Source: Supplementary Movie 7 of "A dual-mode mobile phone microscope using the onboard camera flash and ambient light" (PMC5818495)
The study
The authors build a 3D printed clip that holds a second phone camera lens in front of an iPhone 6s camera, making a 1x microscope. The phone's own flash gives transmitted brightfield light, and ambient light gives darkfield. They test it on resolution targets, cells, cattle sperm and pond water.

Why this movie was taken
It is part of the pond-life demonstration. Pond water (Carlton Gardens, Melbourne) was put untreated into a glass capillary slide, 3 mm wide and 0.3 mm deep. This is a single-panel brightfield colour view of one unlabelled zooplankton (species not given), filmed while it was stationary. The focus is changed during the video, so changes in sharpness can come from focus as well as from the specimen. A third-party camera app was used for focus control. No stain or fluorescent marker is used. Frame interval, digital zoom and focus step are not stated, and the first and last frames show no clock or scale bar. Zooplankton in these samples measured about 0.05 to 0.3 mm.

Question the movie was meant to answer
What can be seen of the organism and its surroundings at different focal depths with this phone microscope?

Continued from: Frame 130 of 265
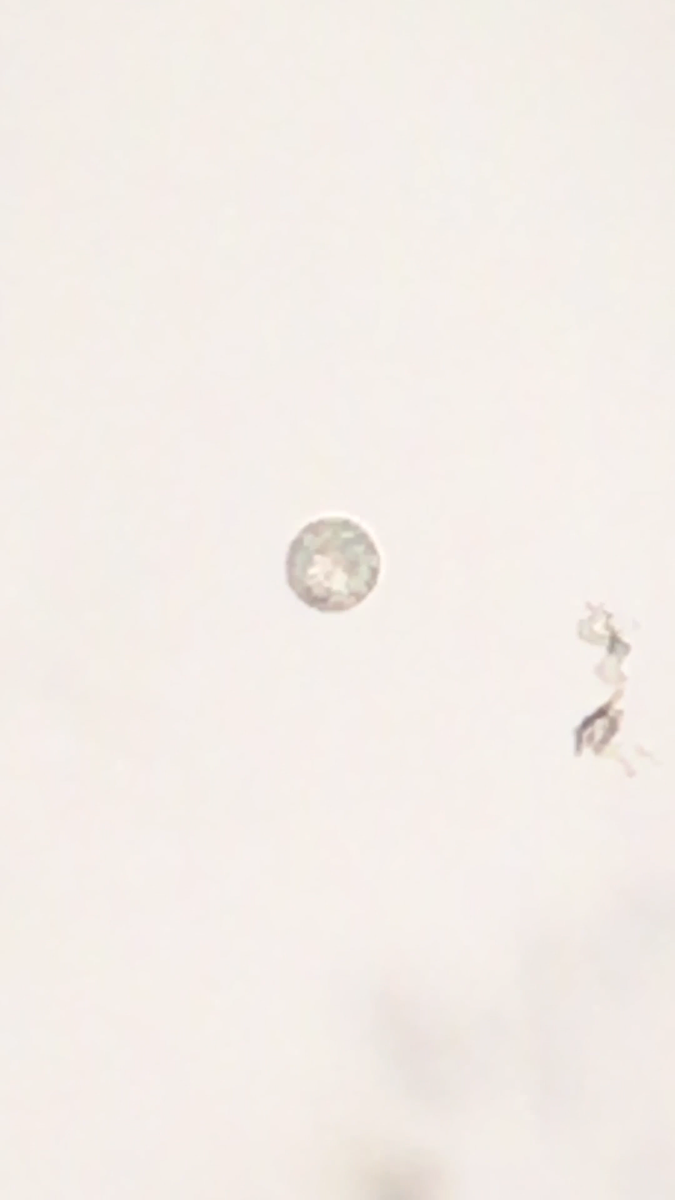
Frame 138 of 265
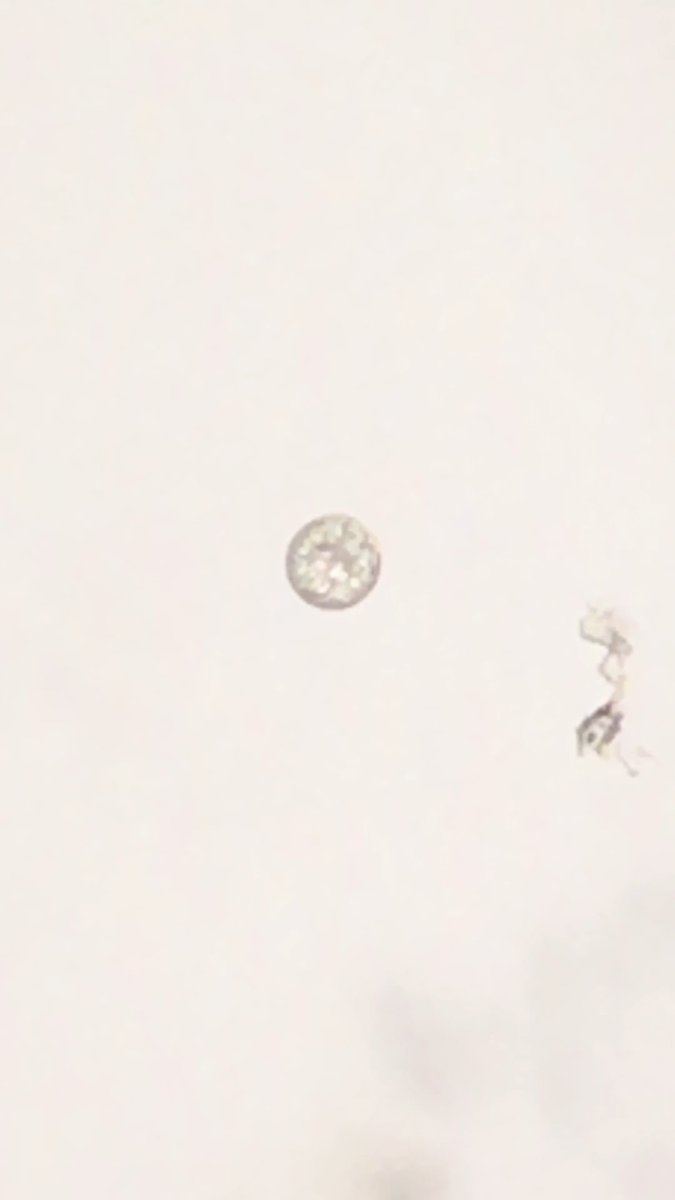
The organism's refractile bodies come back into view, but not in the arrangement seen when the focus first passed this depth. The detritus returns to the same appearance, dark grain included, yet inside the body the large bright bodies that lay near the margin at frames 40 to 47 are missing from those places. An irregular dark gap now lies beside the centre, with two pale clusters next to it. The body has probably tipped or turned since the first pass, bringing different inclusions into the plane; rearranged contents are also possible.

Within this interval the granules sharpen in place, around the margin and in the middle, and none travels across the body. The bright outer halo gives way to a grey rim as the detritus sharpens, so refocusing explains the emergence itself.

Dense reserves in a cyst or egg fit, but food vacuoles in a resting cell or the cells of a spherical colony could look similar. The dark gap could be granule-poor cytoplasm or a nucleus excluding inclusions, but simple shadow between granules is as likely.

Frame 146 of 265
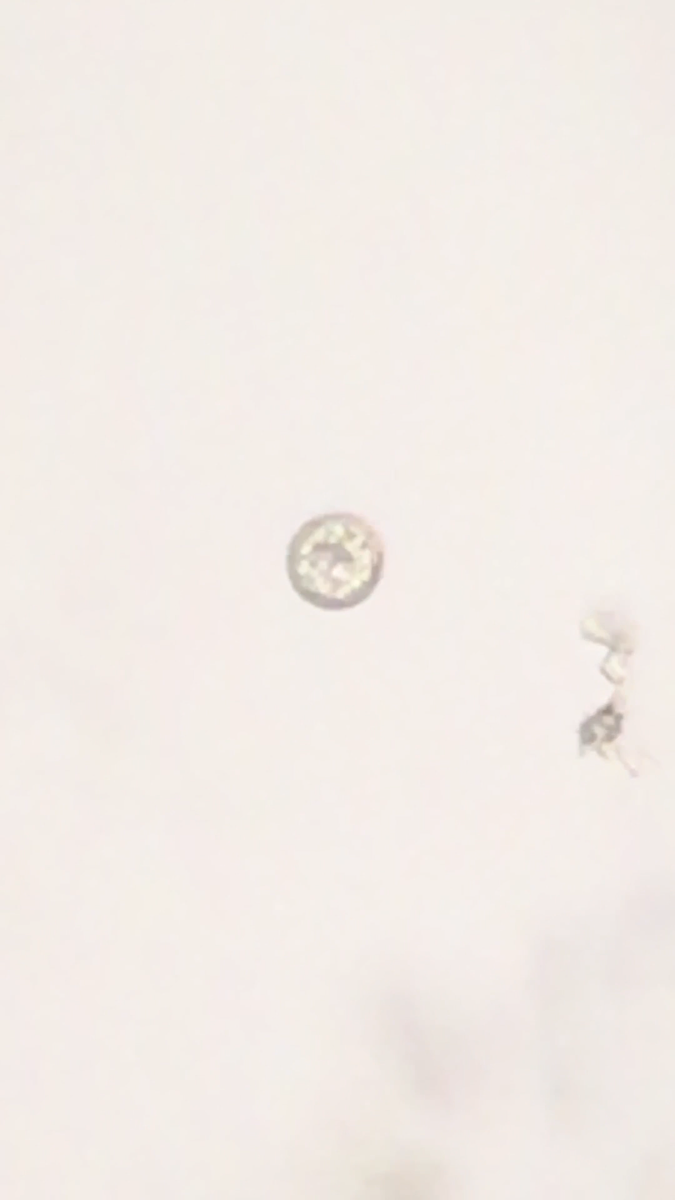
The organism stays quiescent, and its refractile bodies keep their places while the focus moves on through them. The granules near the margin blend into an almost continuous bright ring around a darker, irregular middle, where one or two pale bodies stay put beside the dark gap. The neighbouring detritus softens and its dark grain fades over the same interval, so refocusing explains the change better than granules migrating outward.

A ring around a darker middle also appeared at frame 35, at similar focus, although the individual bodies in it are arranged differently now. I was therefore too quick to put that dark middle down mainly to unfocused granules: a granule-poor centre, perhaps around a nucleus, is again plausible. Light bent by the rounded body could also recreate the same general pattern at the same focus, whichever way the body is turned.

A smooth grey band also returns outside the granules and runs fairly evenly around the body. A wall, shell or granule-free cortex would fit, but its widening with defocus means much of it may be refraction. A cyst or egg remains likely, not proven.

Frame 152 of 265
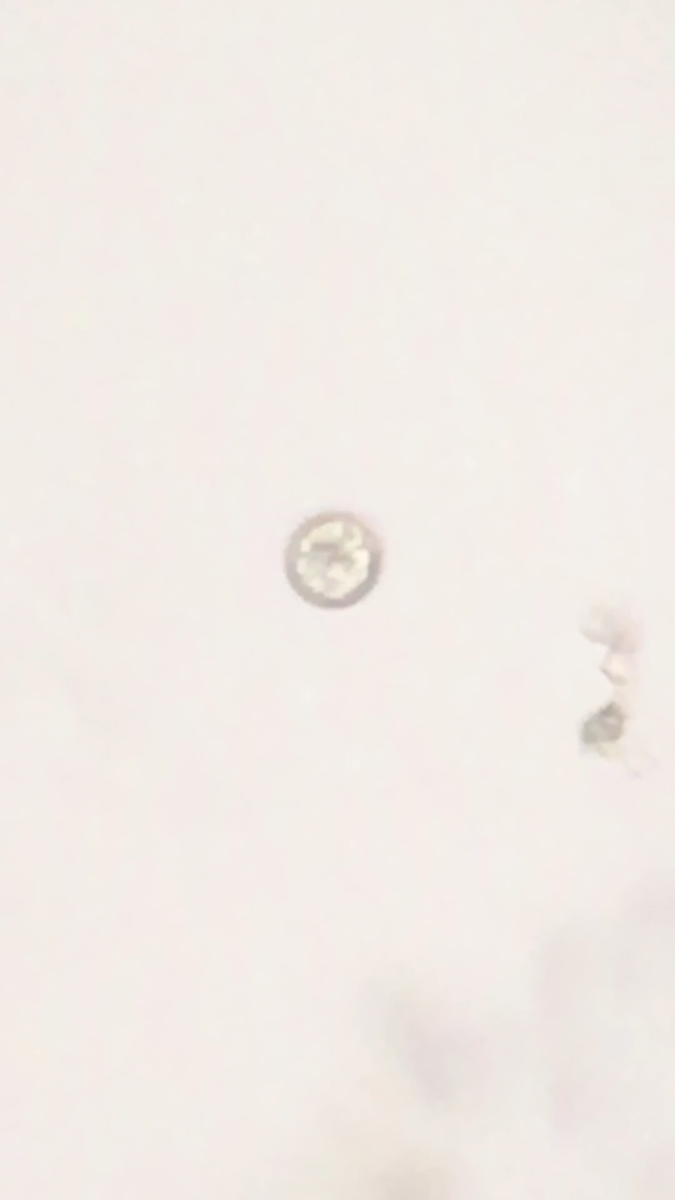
The organism stays quiescent, and no granule can be seen travelling within it. Its refractile bodies lose their separation and merge into a broad pale mass, while the dark gap beside the centre persists but becomes paler and less sharply bounded. The neighbouring detritus blurs over the same frames, its fine projections fading, so the focus is probably leaving the depth they share, back toward the earliest views. A gap that fades this readily could be a shallow granule-poor pocket or shadow between inclusions, so it gives little support for a nucleus.

The grey band outside the granules stays fairly even and widens a little on the side toward the detritus as the view blurs. That gives no support to contents sitting off-centre within a wall: much of the band is probably light bent by the rounded margin. A thin covering remains possible, and the round outline still fits a cyst, an egg or a resting cell.

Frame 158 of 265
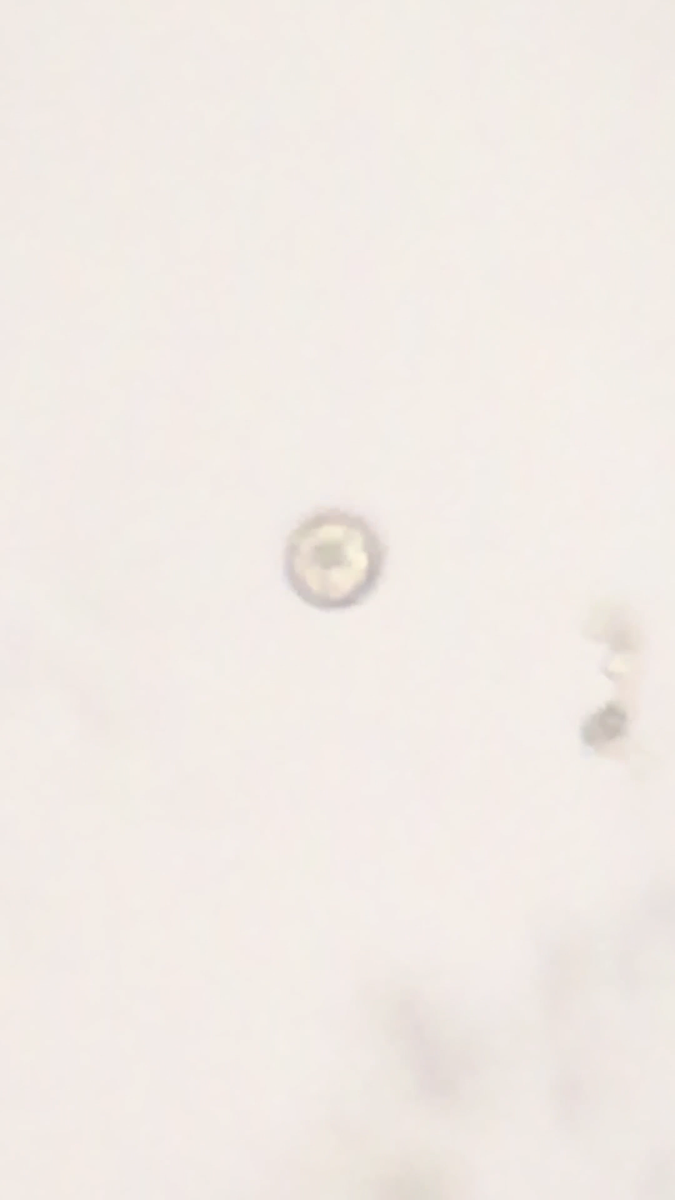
The organism stays round, and its contents blur together where they lie: the separate refractile bodies merge into a smooth pale mass, gradually at first and most clearly at the end. The detritus loses its fine projections over the same frames, so defocus explains this better than any change in the inclusions.

The irregular dark gap doesn't vanish but rounds into a compact grey patch near the centre. A similar patch was present around frame 20, but there it lay farther out, on the flank away from the detritus. It is now closer to the centre and in a clearly different direction from it. If it is the same feature, the body has turned since then, which agrees with the different granule layouts of the first and second passes. A feature that moves with the body would be a lasting region with fewer or less refractile inclusions, so my last note was too quick to call it a shallow pocket. A nucleus or other granule-excluding region would fit, but a rounded body can also cast a central shadow when out of focus, so I can't name it.

The grey margin softens and the outline looks slightly wider, as expected from blur and a small change of magnification with focus. A cyst, an egg or a resting cell still fits.

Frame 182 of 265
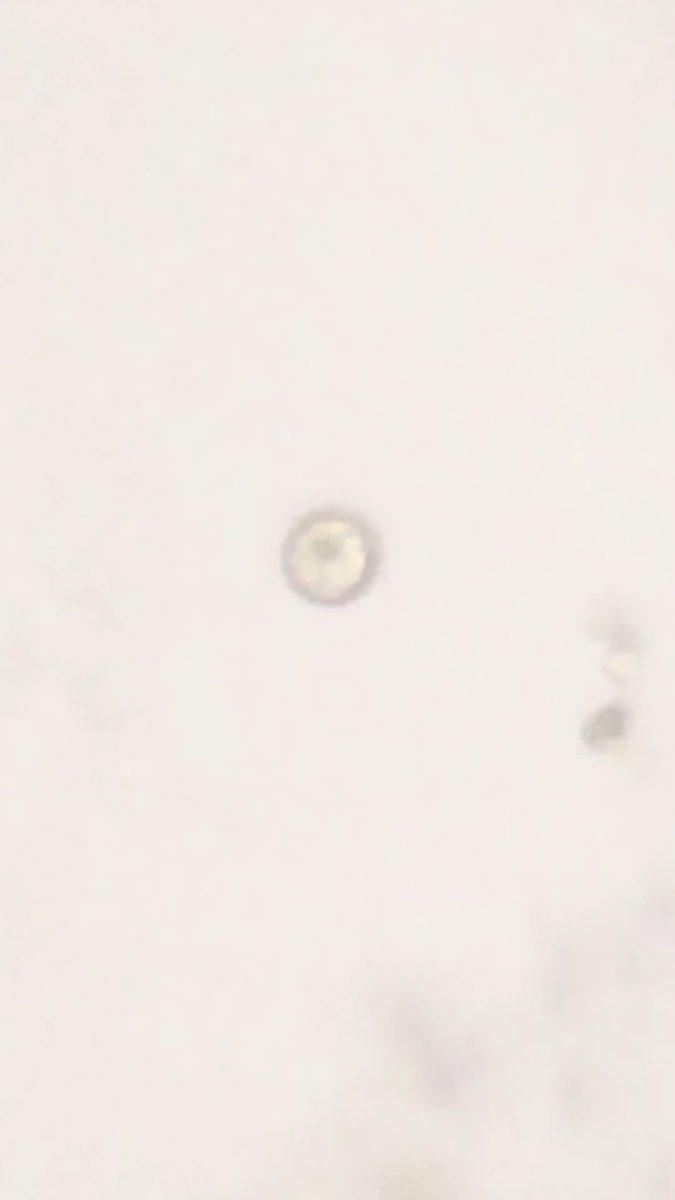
The organism stays quiescent, and its contents hold their arrangement while the focus changes only slightly. The compact grey patch stays just off-centre within the pale mass of inclusions throughout, and the outline keeps its diameter and its place beside the detritus. The patch looks a little smaller and softer by the end, but the detritus also loses a little definition, so slight defocus is enough to explain that.

This near-steady view tests for activity better than the focus sweeps did, and no streaming, rolling or contraction appears. Active freshwater protists often expel water with a contractile vacuole that swells and collapses over seconds to minutes. The patch shows no such cycle, which fits a lasting granule-poor region or a central shadow better. With the frame interval unknown and fine detail blurred, a slow or small vacuole could still be missed, so a cyst or egg gains only slight support over a resting cell.

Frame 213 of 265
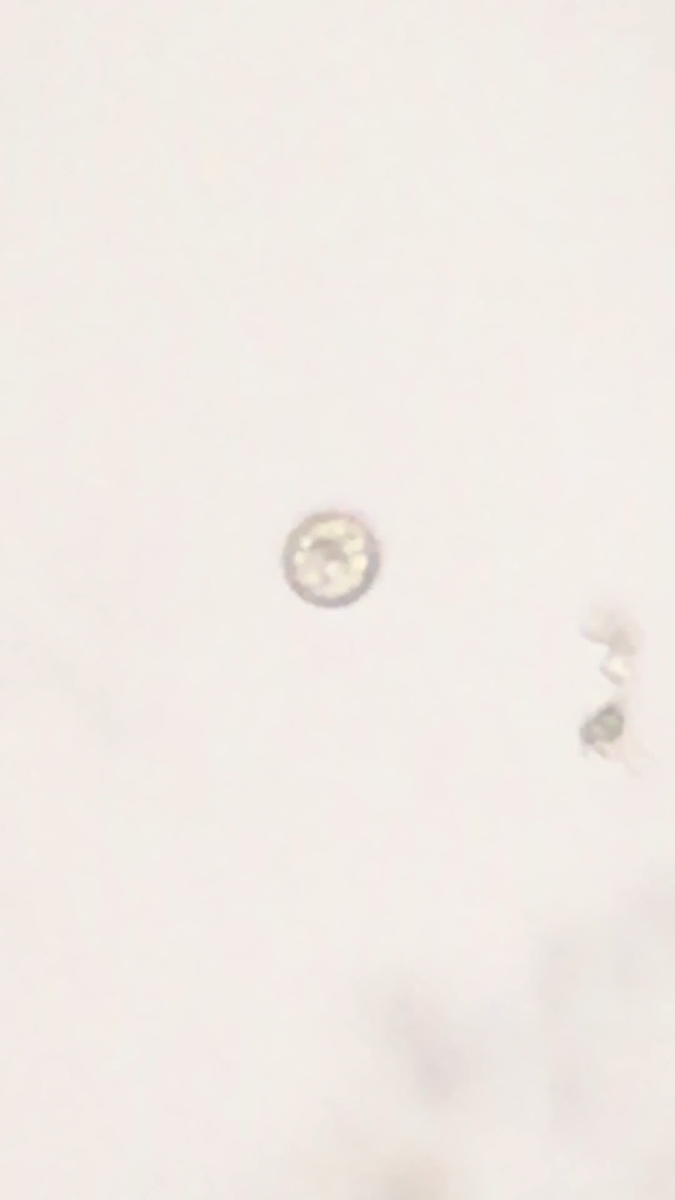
The organism stays quiescent through a long hold and then a refocus. For most of the interval the grey patch stays just off-centre in the pale mass, varying only slightly in sharpness and size. This extends the search for a contractile vacuole without finding a filling and emptying cycle, although a small or slow one could still be hidden by blur. In some ciliates the contractile vacuole disappears on encystment (PMC8891572), so its absence would also suit a cyst.

Only at the end do the refractile bodies separate again, ringing the margin with a few pale ones nearer the middle. The detritus regains its fine projections and mottled grain at the same moment, so this is refocusing rather than granules forming.

The patch resolves into an irregular dark gap between granules, and gap and granules match those of frames 146 to 152 once the whole set is turned by about ten degrees. The inclusions have therefore kept their places relative to one another while the body, or everything inside its outline, has turned slightly. A granule-poor region fits the gap better than the simple central shadow I allowed at frame 158, though spaces between stacked inclusions could look alike. A cyst, an egg or a resting cell all remain possible.

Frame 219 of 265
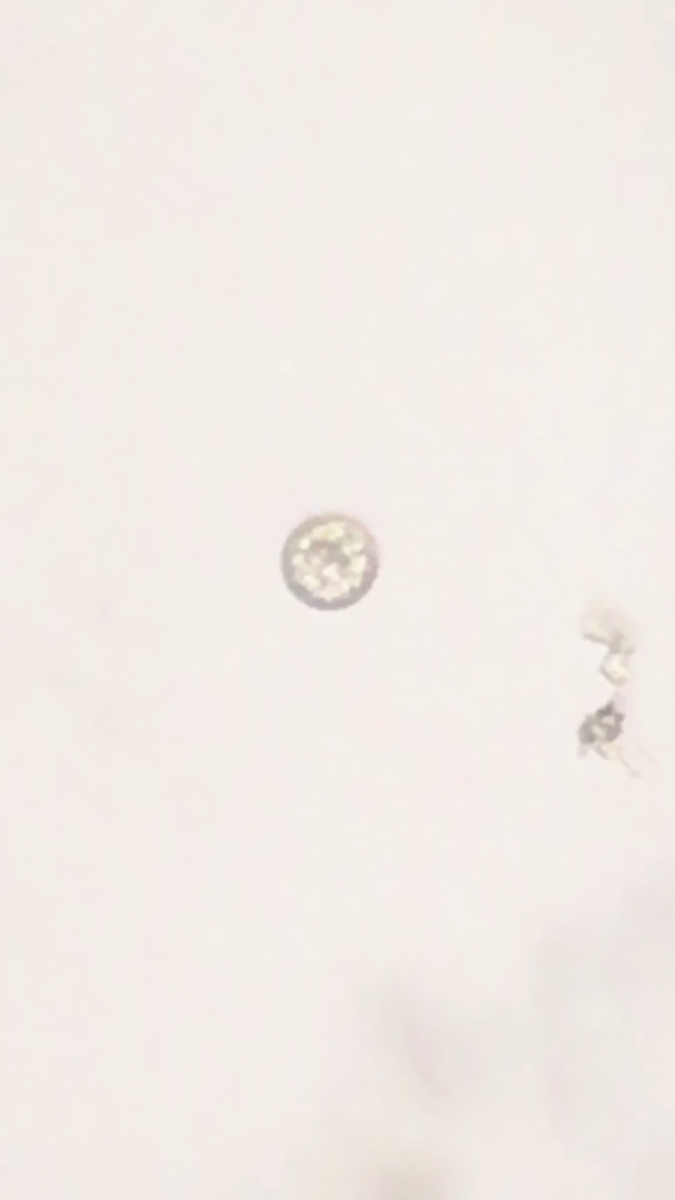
The organism stays quiescent, and its refractile bodies resolve where they lie as the focus moves deeper into the depth they share with the detritus. Bright beads become distinct one after another around the margin, and several separate in the middle. Their layout matches the second pass, around frames 146 to 152, after a turn of about ten degrees; it does not match the first pass at frames 35 to 40. None travels across the body, and the detritus gains a crisper dark grain and fine projections in step. Finding the same set of inclusions again, slightly turned, favours long-lived bodies such as stored reserves in a loose cell or egg over material being carried by streaming.

The dark gap persists just off-centre but is narrowed and broken by granules beside it. The granule-poor region I favoured at the last note must therefore be small or limited to some depths, and a large central nucleus gains no support.

The grey band stays clear even as the granules sharpen. Defocus alone therefore explains it less well than I suggested at frame 152; a wall or granule-free cortex is plausible again, alongside refraction at the margin. A cyst, an egg or a resting cell still fits.

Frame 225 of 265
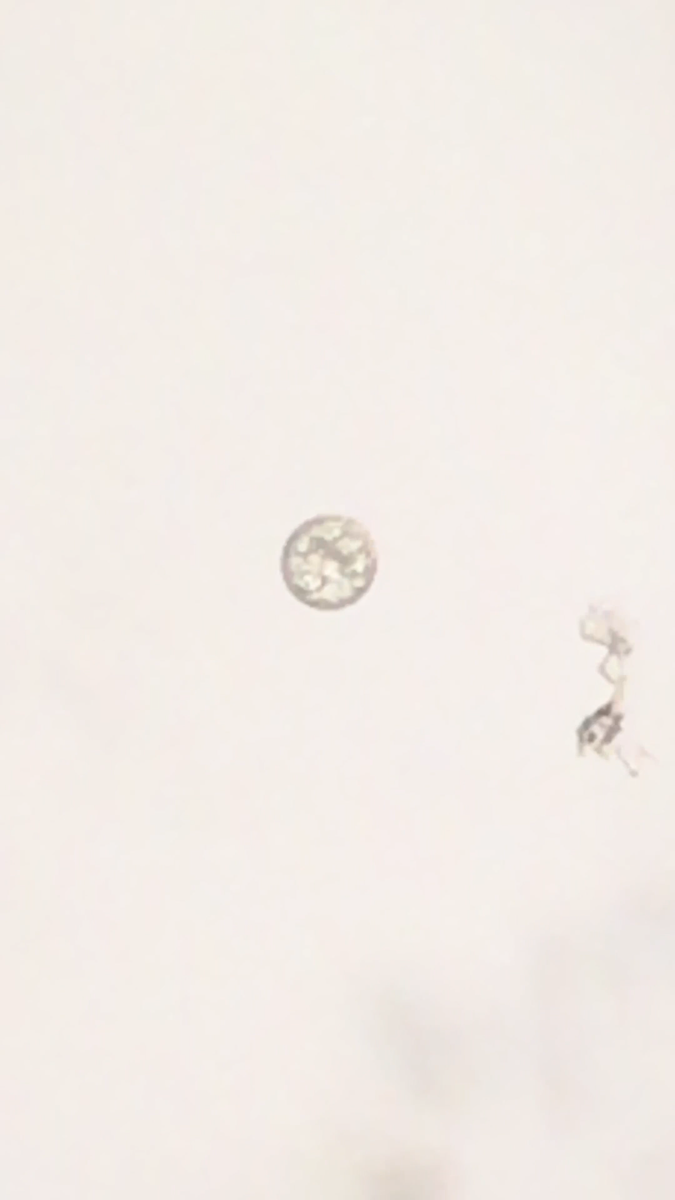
The organism stays quiescent, and its refractile bodies now appear to fill it almost to the surface. As the focus moves on, the granules look larger and more angular, closely packed with narrow dark seams between them. They keep roughly the same places, while the neighbouring detritus opens into finer loops and a mottled grain. Tightly packed reserve bodies, such as the yolk or lipid of a resting egg or the stores of a cyst, would look like this, but so might crowded food vacuoles or the cells of a spherical colony.

The grey band thins to a narrow, more even line as the granules reach outward. This corrects my last note: much of the band was probably refraction at the curved margin, so any wall or granule-free cortex must be thin.

The irregular dark gap beside the centre persists through this refocusing, so a small granule-poor pocket remains plausible, though it can't be called a nucleus.

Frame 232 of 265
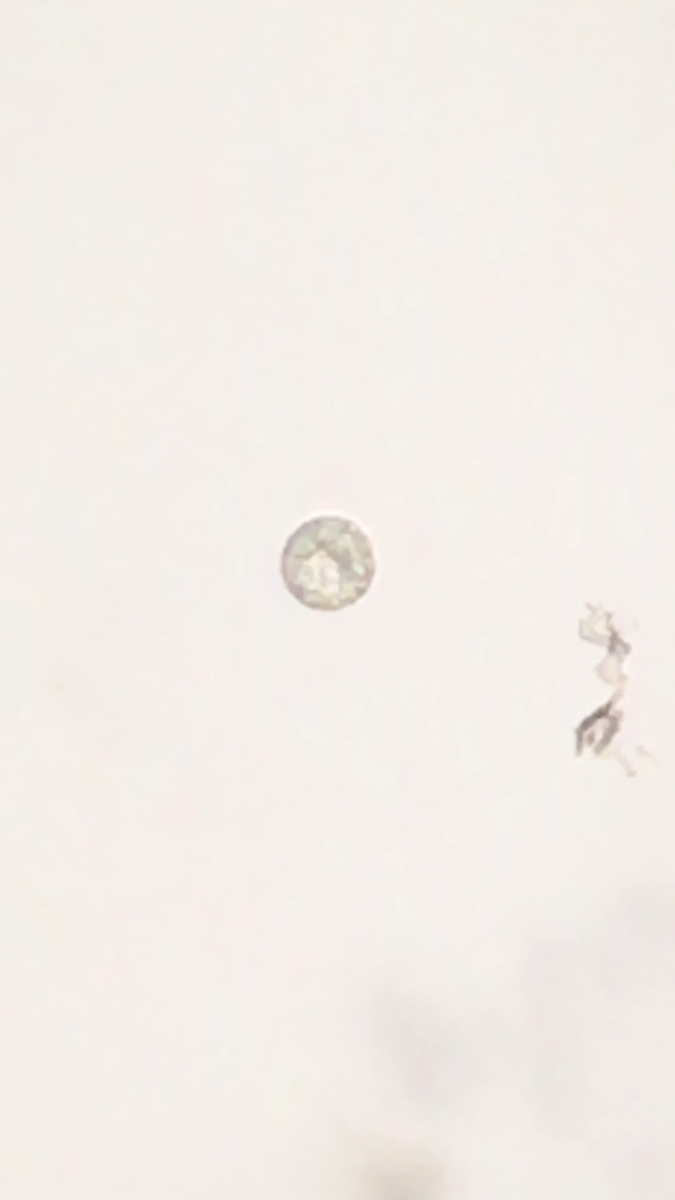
The organism stays quiescent, with the focus probably passing the depth where its inclusions look sharpest and nearing one face of the body. The refractile bodies around the margin dim gradually and then, near the end, merge into a grey mottled zone, while a pale cluster near the centre remains bright beside the lasting dark gap. None of the granules can be seen travelling inward.

A thin bright halo replaces the grey band outside the body, and the neighbouring detritus loses its dark grain while keeping crisp edges. Halo and detritus looked the same at frame 53, but the contents did not: the pale cluster and the dark gap now lie differently. At the same focal setting, then, the body presents a different face, so it has turned or rearranged its inclusions since the first pass. The halo is still strongest along the same part of the edge. That suggests slanted light and refraction at the rounded margin rather than a lopsided covering, and leaves room for only a thin wall or cortex.

A faint tint returns at this focus, as it did before, which favours colour fringing over algal pigment. A cyst, an egg or a resting cell still fits.

